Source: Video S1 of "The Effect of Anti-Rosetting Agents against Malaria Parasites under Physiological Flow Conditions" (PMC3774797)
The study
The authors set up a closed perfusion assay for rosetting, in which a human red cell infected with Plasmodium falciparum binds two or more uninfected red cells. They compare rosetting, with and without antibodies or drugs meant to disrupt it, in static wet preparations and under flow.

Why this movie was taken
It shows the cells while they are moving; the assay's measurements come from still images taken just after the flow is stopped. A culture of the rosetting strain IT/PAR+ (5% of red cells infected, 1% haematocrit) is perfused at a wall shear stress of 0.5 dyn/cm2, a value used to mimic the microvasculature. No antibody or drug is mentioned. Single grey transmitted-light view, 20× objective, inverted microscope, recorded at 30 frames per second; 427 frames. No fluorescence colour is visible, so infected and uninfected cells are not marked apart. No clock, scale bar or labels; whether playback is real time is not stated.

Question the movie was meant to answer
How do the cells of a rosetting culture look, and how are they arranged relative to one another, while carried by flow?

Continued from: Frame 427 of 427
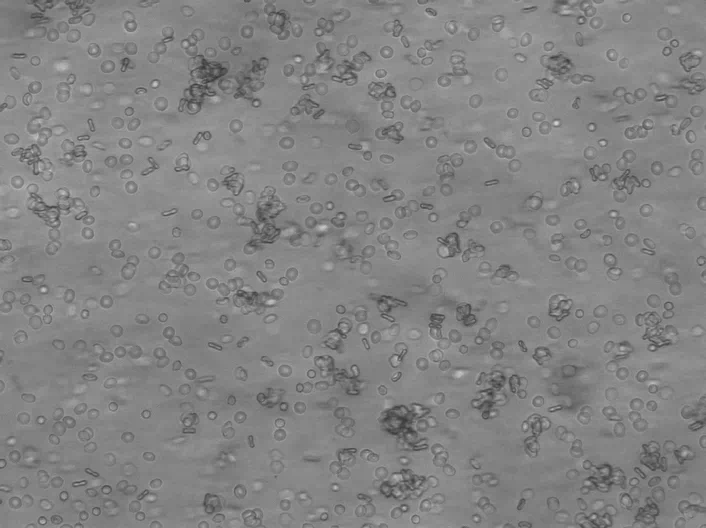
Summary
In rosetting *P. falciparum*, an infected red cell binds uninfected neighbours, through PfEMP1 in other work, while fluid shear pulls on those bonds. Here clusters already travel among many free, tumbling cells at frame 1, and several keep their identity across tens of frames (by frames 55 and 163). New clusters replace those carried out, so changes in their number or size do not show rosettes forming or dissolving. Speeds differ with probable depth, and blurred masses pass over slower cells. The flow also pulses. It almost stops for a frame or so near frames 8, 138, 267 and 396, about 4.3 s apart at 30 frames per second, and surges and slows between halts (fast near frames 92–105 and 210, lastingly slower from about 298). Large aggregates come through this without visible breakup, and probably roll and deform between frames 354 and 368 (11.8–12.2 s). Possible separations around frames 412–417 are equally, or better, explained by clumps at different depths sliding past one another. Meanwhile single discs that barely move rise from one or two to about 30. The recording ends (14.2 s) with cohesive clusters among free cells.

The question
The movie answers this partly. It shows that cells carried by flow are mostly single discs and rods, interspersed with compact clusters from about single-rosette size to many-celled, lobed aggregates (frames 1, 217, 358 and 427). By the end, sharp single cells move about half a cell diameter per frame, large clumps one or more, and defocused masses several, as expected of layered flow near a wall. Shared motion over successive frames shows best that many clusters are bound units. The clump followed between frames 109 and 163, through a halt of the flow, and the paired clumps before frame 271 support this, and the tall clump at frames 358–368 appears to turn without losing its lobes. Arrangement within clusters is less clear: only occasional clusters, as near frame 325, suggest cells ringed around a centre. Infected cells are unmarked, depth overlap mimics clustering, and rouleaux-like contacts remain possible.

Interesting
1. Many aggregates look too large for one rosette, often with two lobes (frames 358–368). Rosettes may link through shared uninfected cells or infected-cell clumping, and some contacts may be rouleaux. Confidence is moderate that they are bound, low on how. A DNA dye for parasites with confocal imaging would count infected centres per aggregate, and uninfected and non-rosetting controls would reveal background stacking.

2. The flow is pulsed, so clusters here meet changing shear, not a constant 0.5 dyn/cm2, yet they change outline and stay whole. Confidence is high for the pulses, moderate for cohesion, and low for cells pivoting on held bonds, since turning looks similar. Tracking clusters in three dimensions under steady and pulsed flow, with and without anti-PfEMP1 antibody, would test this.

3. About 30 face-on single discs end up creeping at roughly a tenth of their neighbours' speed. They may simply have settled on the channel floor, or be held there by weak adhesion. Confidence is high that they accumulate, low on why. Marking infected cells and comparing coated with uncoated channels would separate these. Clusters that pass over others without capturing them (frames 412–427) may be at other depths, so depth-resolved tracking is needed to tell collisions from overlap.

